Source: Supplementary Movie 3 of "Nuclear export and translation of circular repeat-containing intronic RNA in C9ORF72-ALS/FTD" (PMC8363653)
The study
The authors use single-molecule imaging in human cells to follow RNA carrying the GGGGCC repeat expansion of C9ORF72 intron 1, linked to ALS and frontotemporal dementia, and to test its translation without an AUG start codon (RAN translation).

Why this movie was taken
It examines the reporter under oxidative stress. Live U-2 OS cells stably expressing a membrane-tethered MS2 coat protein were transiently transfected with a splicing reporter carrying 70 GGGGCC repeats, SunTag epitopes (GR frame) and MS2 sites in the intron. Sodium arsenite (2 mM in the legend; the methods say 2 uM) was added at time 0. Magenta: intron RNA (stdMCP-Halotag-CAAX with JF646 dye). Green: scFv-sfGFP, which binds SunTag peptide as it is made; unbound scFv-sfGFP also fluoresces. Panels from left: magenta, green, merge. Imaged every 30 s for 30 min; the clock reads 00:00 to 30:00 (min:s). Some frames in the file are repeats. Scale bar 2 µm.

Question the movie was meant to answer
Does the SunTag signal, alone or together with the RNA spots, change over time after arsenite is added, and if so how and when?

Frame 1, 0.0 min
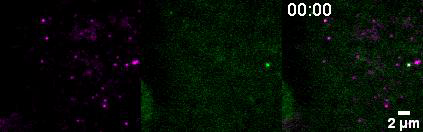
These U-2 OS cells are carrying intron RNAs that contain 70 GGGGCC repeats, a sequence that ribosomes can translate without an AUG. Coat protein anchored in the membrane by its CAAX tail grips the MS2 sites and holds each RNA near the cell surface, where it can be followed for minutes. When a ribosome reads the GR frame, SunTag epitopes emerge and scFv-sfGFP binds them, so many antibodies gather on the nascent chains and stand out above the diffuse unbound pool. An RNA spot with a coincident SunTag spot is therefore a candidate translation site. This is the untreated state, before arsenite. In other work arsenite drives eIF2α phosphorylation, which suppresses most canonical initiation, while translation of GGGGCC repeats rises (PMC5754368).

Before stress the repeat RNA is mostly silent: of some twenty intron RNA spots, only one clearly carries a concentrated SunTag signal. Its much brighter RNA neighbour, probably several RNAs clustered together, has none, so RNA abundance alone does not predict translation. The even scFv-sfGFP haze across the cytoplasm suggests that antibody remains available for new peptide. One frame cannot show whether the paired spot is actively translating, stalled, or holding finished peptide; its persistence and intensity will help.

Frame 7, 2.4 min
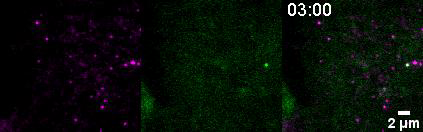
Over three minutes before arsenite, repeat translation is steady and rare: the one RNA with a concentrated SunTag signal keeps both signals together in every frame, at nearly constant brightness, and no other RNA gains a lasting one. Staying paired as it shifts slightly favours peptide physically held on the RNA over chance overlap. It still doesn't separate ongoing synthesis from stalled ribosomes, because ribosomes in U-2 OS cells move at only about 3 codons per second on a SunTag reporter (PMC4889334), so one passage along a long array takes minutes.

A second SunTag spot appears about 3.5 µm from this site at 01:00, without an RNA partner, and is gone by 01:30. It is probably a released, multi-epitope protein diffusing through the focal plane, or a translating RNA not tethered at the membrane, rather than a new start on a tethered RNA. The diffuse scFv-sfGFP haze rises about 1.6-fold in the 01:30 frame alone and then falls back, so single-frame changes in haze say little about the antibody pool.

The bright RNA neighbour now resolves into a large spot and a smaller one, supporting the cluster reading, and remains without SunTag. One persistent site is therefore the unstressed baseline, though a short one.

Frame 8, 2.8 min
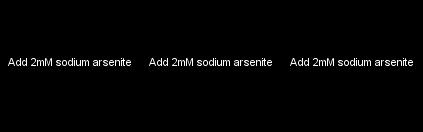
The cells are not visible here: a card reading "Add 2mM sodium arsenite" replaces the images, so this frame says nothing about RNA or SunTag. It marks drug addition, after the three-minute untreated baseline. The legend's time 0 is therefore probably now. The real time lost while the drug went in is not shown. The card also agrees with the legend's 2 mM rather than the methods' 2 µM.

The one persistently paired RNA shows that some repeat translation, or at least retained peptide, existed before stress. In other work, arsenite causes oxidative stress and activates the kinase HRI, which phosphorylates eIF2α (PMC5722904). At 2 mM, a high dose, this probably begins within minutes. New SunTag spots on silent RNAs would suggest fresh initiation; loss of the existing one would suggest run-off without replacement, though bleaching or drift out of focus could mimic it.

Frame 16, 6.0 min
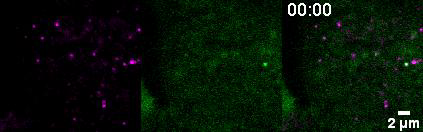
The cells are back in view with the clock reset to 00:00, the start of the arsenite series. It is a new image of the same field, not a repeat of the opening frame: the established site has shifted by about 0.3 µm and other RNAs lie differently.

The repeat RNA is still almost entirely silent. One intron RNA carries concentrated SunTag peptide, while its brighter, probably clustered neighbour and nearly all the others carry none. Peptide has therefore stayed with that RNA across drug addition, through retention or renewed synthesis. A second RNA has a faint coincident scFv-sfGFP signal, too close to the patchy unbound pool to call translation.

The diffuse scFv-sfGFP haze is about 1.5 times the usual baseline level. The haze could change this way through focus or cell position after drug addition, as easily as through more antibody or free SunTag protein near the membrane.

Any eIF2α phosphorylation has had little time to act here, so this is the reference: about one clear SunTag-positive RNA, against which new or lost spots can be judged.

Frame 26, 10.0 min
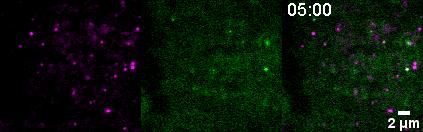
The cell keeps its one established SunTag site through five minutes of arsenite and gains a possible second. The paired RNA and its peptide stay together at similar brightness, drifting with nearby RNAs. This argues against rapid shutoff with peptide release, but arsenite could also stall ribosomes and hold the peptide in place.

Above it, scFv-sfGFP gathers from a vague patch by about 01:30 into a distinct focus at 03:30, still present at 05:00. An intron RNA signal lies within half a micrometre, sometimes overlapping the focus and sometimes clearly beside it, so new repeat translation is plausible. The focus is broader than the other SunTag spots and imperfectly paired, though, so released SunTag protein or antibody gathered in a compartment is also possible.

A compact SunTag spot also emerges near the upper cell edge from about 04:30, over a very dim RNA; it needs to persist before it counts as a start, as do the other faint puncta at 05:00. The bright RNA cluster rearranges but gains no SunTag.

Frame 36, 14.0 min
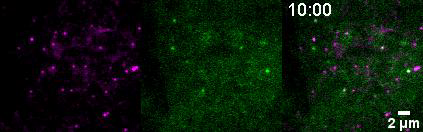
SunTag peptide now sits on more repeat RNAs, by more than one route. Near the upper cell edge, the compact spot first seen around 05:00 recurs in nearly every frame over a dim RNA. In the lower middle of the field, an RNA comes into view at 06:00 already with faint SunTag, which is clear by 06:30 and stays paired through 10:00. No RNA was detectable there before, so this is probably a molecule newly captured at the membrane or in focus while being translated, not a silent tethered RNA switching on. A third RNA, higher up, can be followed from the first minutes of arsenite with weak, flickering SunTag and carries a distinct spot from 08:30: the best candidate so far for a start on a tracked RNA.

With the established site unchanged in brightness, about four RNAs now hold concentrated GR-frame peptide, against one at the start. Persistence over several frames fits nascent chains on tethered RNA better than passing protein.

The broad focus dims from about 07:30. By 06:00 the nearest clear RNA was some 0.8 µm away, so released protein or an antibody-rich compartment is more likely there.

The timing fits stress signalling that favours non-AUG initiation, as reported elsewhere, but eIF2α is not measured here, and spontaneous bursts could produce such small numbers. The large RNA cluster remains without SunTag, and an unpaired SunTag spot near the edge at 10:00 needs to persist.

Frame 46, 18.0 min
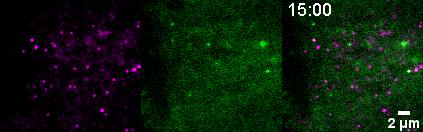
Repeat RNAs now both lose and gain GR-frame peptide, so translation here looks like episodes on single RNAs. The lower-middle site drops from full SunTag signal at 10:30 to none at 11:00 while its RNA is still there. The higher site stays paired through 13:30, weakens at 14:00 and is gone by 14:30, again leaving its RNA. Such rapid losses argue against ribosomes permanently frozen on those RNAs and suggest one or a few chains leaving together; a string of ribosomes finishing one by one would probably fade over minutes.

Meanwhile an edge RNA that has been tracked without SunTag since the start of arsenite shows its first coincident signal between 11:30 and 12:30, then flickers near detection. The upper-edge site persists over its dim RNA. A compact SunTag spot in the upper middle holds from about 12:30, with at most a faint RNA about 0.2 µm away.

The established site persists but is dimmer at 15:00, which could be run-off, bleaching or focus. The broad scFv-sfGFP focus is bright again at 15:00, with only weak RNA signal under it; its size and flickering suggest gathered SunTag protein or antibody.

Losses partly offset gains, which makes the net effect of arsenite uncertain over these five minutes, but the cell still holds more SunTag-positive RNAs than before the drug.

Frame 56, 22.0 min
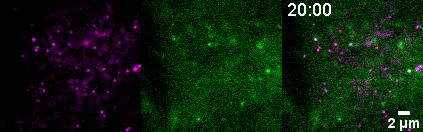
Repeat translation, or at least bound GR-frame peptide, is now held on several RNAs twenty minutes into arsenite. The established RNA keeps its SunTag throughout, dim at 15:00-15:30 but close to its earlier brightness again by 17:00, so that dimming was probably a fluctuation rather than the start of run-off.

The edge RNA, which was silent for the first eleven minutes, keeps a weak signal and then carries a distinct SunTag spot from 17:30 to 20:00. Because this RNA was visible and tethered the whole time, its slow gain is the clearest case of peptide accumulating on a previously silent molecule, as expected if ribosomes began to load. It lies about 10 µm from the RNA that lost its SunTag near 14:00, and that RNA stays silent here. The upper-edge site fades around 17:00 and returns faintly.

The compact spot stays almost in place, and an RNA signal strengthens beneath it, within about 0.2 µm in most frames. Such immobility and overlap fit peptide on a tethered RNA better than freely released protein. The broad focus keeps fluctuating with inconsistent RNA overlap, and the new lower SunTag spots lack lasting partners.

The diffuse scFv-sfGFP haze has also risen, to about 1.7 times its level at the start of arsenite; free SunTag protein, antibody or a change in focus could each contribute.

Most RNAs, including the cluster, remain silent. Stalling could still explain the long-lived site.

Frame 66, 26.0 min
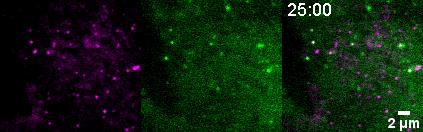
GR-frame peptide now sits on more repeat RNAs, with the gain concentrated near the cell edge. The established RNA and the edge RNA hold their SunTag spots through 25:00, and the edge RNA's signal keeps growing. The compact spot now has a clear RNA directly beneath it, making it a paired site. Just above the edge RNA, the upper-edge site present since about 05:00 has drifted inward and brightens again, and its RNA becomes easier to see by 25:00.

Below them, another SunTag spot grows from barely visible at 20:00-21:00 to distinct at 22:30 and bright at 25:00, on a dim RNA that stays within about 0.15 µm of it. Peptide building up on an RNA already in place fits a new translation start.

The bright cluster is no longer entirely negative: a faint SunTag spot sits at its margin between about 20:30 and 23:30, too brief and too close to several RNAs to assign. The broad focus overlaps an RNA signal through much of this interval, so a translation site within it cannot be excluded.

About five paired sites compare with one at the start, which fits repeat translation rising under arsenite. More RNAs are also detected than at the start, so part of the rise may be more molecules in view. Spontaneous bursts or a focus shift remain possible. The bright upper SunTag spot at 25:00 has no RNA partner and is too new to interpret.

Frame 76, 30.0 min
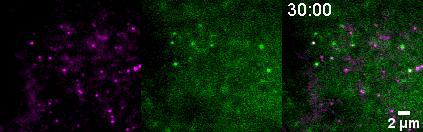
The repeat RNA reaches thirty minutes of arsenite with SunTag peptide on about five molecules, against one at the start, and no global shutoff. The established site and the edge RNA keep clear paired signals through 30:00, and the compact spot stays put over its RNA. Such long-lived signals fit continued RAN translation, but stalled ribosomes could produce them too.

The upper-edge site flares at 29:00 and at 30:00 still sits on its dim RNA. The SunTag spot below the edge RNA creeps inward by nearly 2 µm after 27:00; its dim RNA is lost to view around 28:00 but lies beside it again by 29:00. A nearby SunTag-negative RNA also shifts inward, so the tether or the cell edge itself is probably moving, carrying RNA and peptide together. Just inward, another tracked RNA that had been silent carries faint SunTag from about 25:00, a possible further start.

The broad focus persists, sometimes over an RNA and sometimes beside one, and remains unassigned. The bright upper spot is gone within 30 s, fitting passing protein.

The rise is larger than the growth in visible RNA alone, so the images fit increased repeat translation under arsenite. With one cell and so few sites, they cannot show that arsenite caused it, and most RNAs remain silent.

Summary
U-2 OS cells tether intron RNAs carrying 70 GGGGCC repeats at the membrane, where scFv-sfGFP collects on SunTag peptide made from the GR frame. In the three untreated minutes before the arsenite card, one RNA held concentrated SunTag while about twenty others were silent. That RNA kept its peptide through 30:00 of arsenite, within 10-15% of its starting brightness apart from a temporary dimming near 15:00.

Other RNAs became positive at different times. An upper-edge site carried SunTag over a dim RNA from about 05:00 to 30:00, with faint spells. A lower-middle RNA came into view with SunTag at 06:00 and lost it abruptly by 11:00. A higher RNA was clearly positive from 08:30 to 13:30, then silent to the end. An edge RNA, tracked without SunTag for eleven minutes, gained it from about 11:30-12:30 and kept building to 30:00. A compact spot from about 12:30 proved to lie on an RNA, and another site near the edge grew from about 21:00. Most RNAs stayed silent.

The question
Yes, SunTag changes after arsenite. Paired sites rise from one before the drug and at 00:00, to about four at 10:00, dip near 15:00 as two are lost, and reach about five at 25:00-30:00. The first gains come at about 05:00-08:30. Detected RNAs rise only about 1.8-fold, so more visible RNA does not explain all of the increase. Diffuse scFv-sfGFP also rises, from the start of arsenite to a plateau about 1.7 times higher near 17:00; focus, antibody supply or free SunTag protein could do this.

Translation is not visibly shut off, and the gain fits reports that GGGGCC RAN translation increases under stress through eIF2α phosphorylation (PMC5754368), although those assays ran for hours. The movie cannot establish that arsenite caused the gain: it is one small field with a three-minute baseline and no untreated 30-minute control. The same paper's Movie S2, with no drug stated, shows one site holding fluctuating SunTag for 15 min, so persistence alone is not a stress response. The new sites are the evidence, and persistent ones could still be stalled ribosomes.

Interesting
The edge RNA changes from silent to positive while in view, and its SunTag grows gradually over more than fifteen minutes. Ribosomes probably began loading and peptide accumulated faster than it left. I am confident of the change, not of its trigger. The same field filmed for 30 minutes with vehicle, and with arsenite plus ISRIB, would test whether eIF2α signalling drives it.

Two other RNAs lose SunTag within a minute or less while remaining tethered, whereas the established site keeps it for over 30 minutes. The losses suggest one or a few chains released together; the persistence could be repeated initiation or stalling, since arginine-rich GR repeats can stall ribosomes as they are made (PMC7124463). Harringtonine should clear a site whose ribosomes run off, puromycin should release nascent chains, and photobleaching recovery would reveal new synthesis, with antibody exchange controlled.

The bright RNA cluster beside the established site stays almost negative, with only faint SunTag at its margin around 20:30-23:30. It may hold RNAs inaccessible to ribosomes; exon and intron probes after live imaging would compare splicing states. The broad focus above the established site is wider than a single site and overlaps RNA only part of the time, so it could be GR protein in a granule or on a vesicle, or a translation site within one. Co-imaging G3BP1 and endosomal markers, with a no-SunTag control, would separate these.

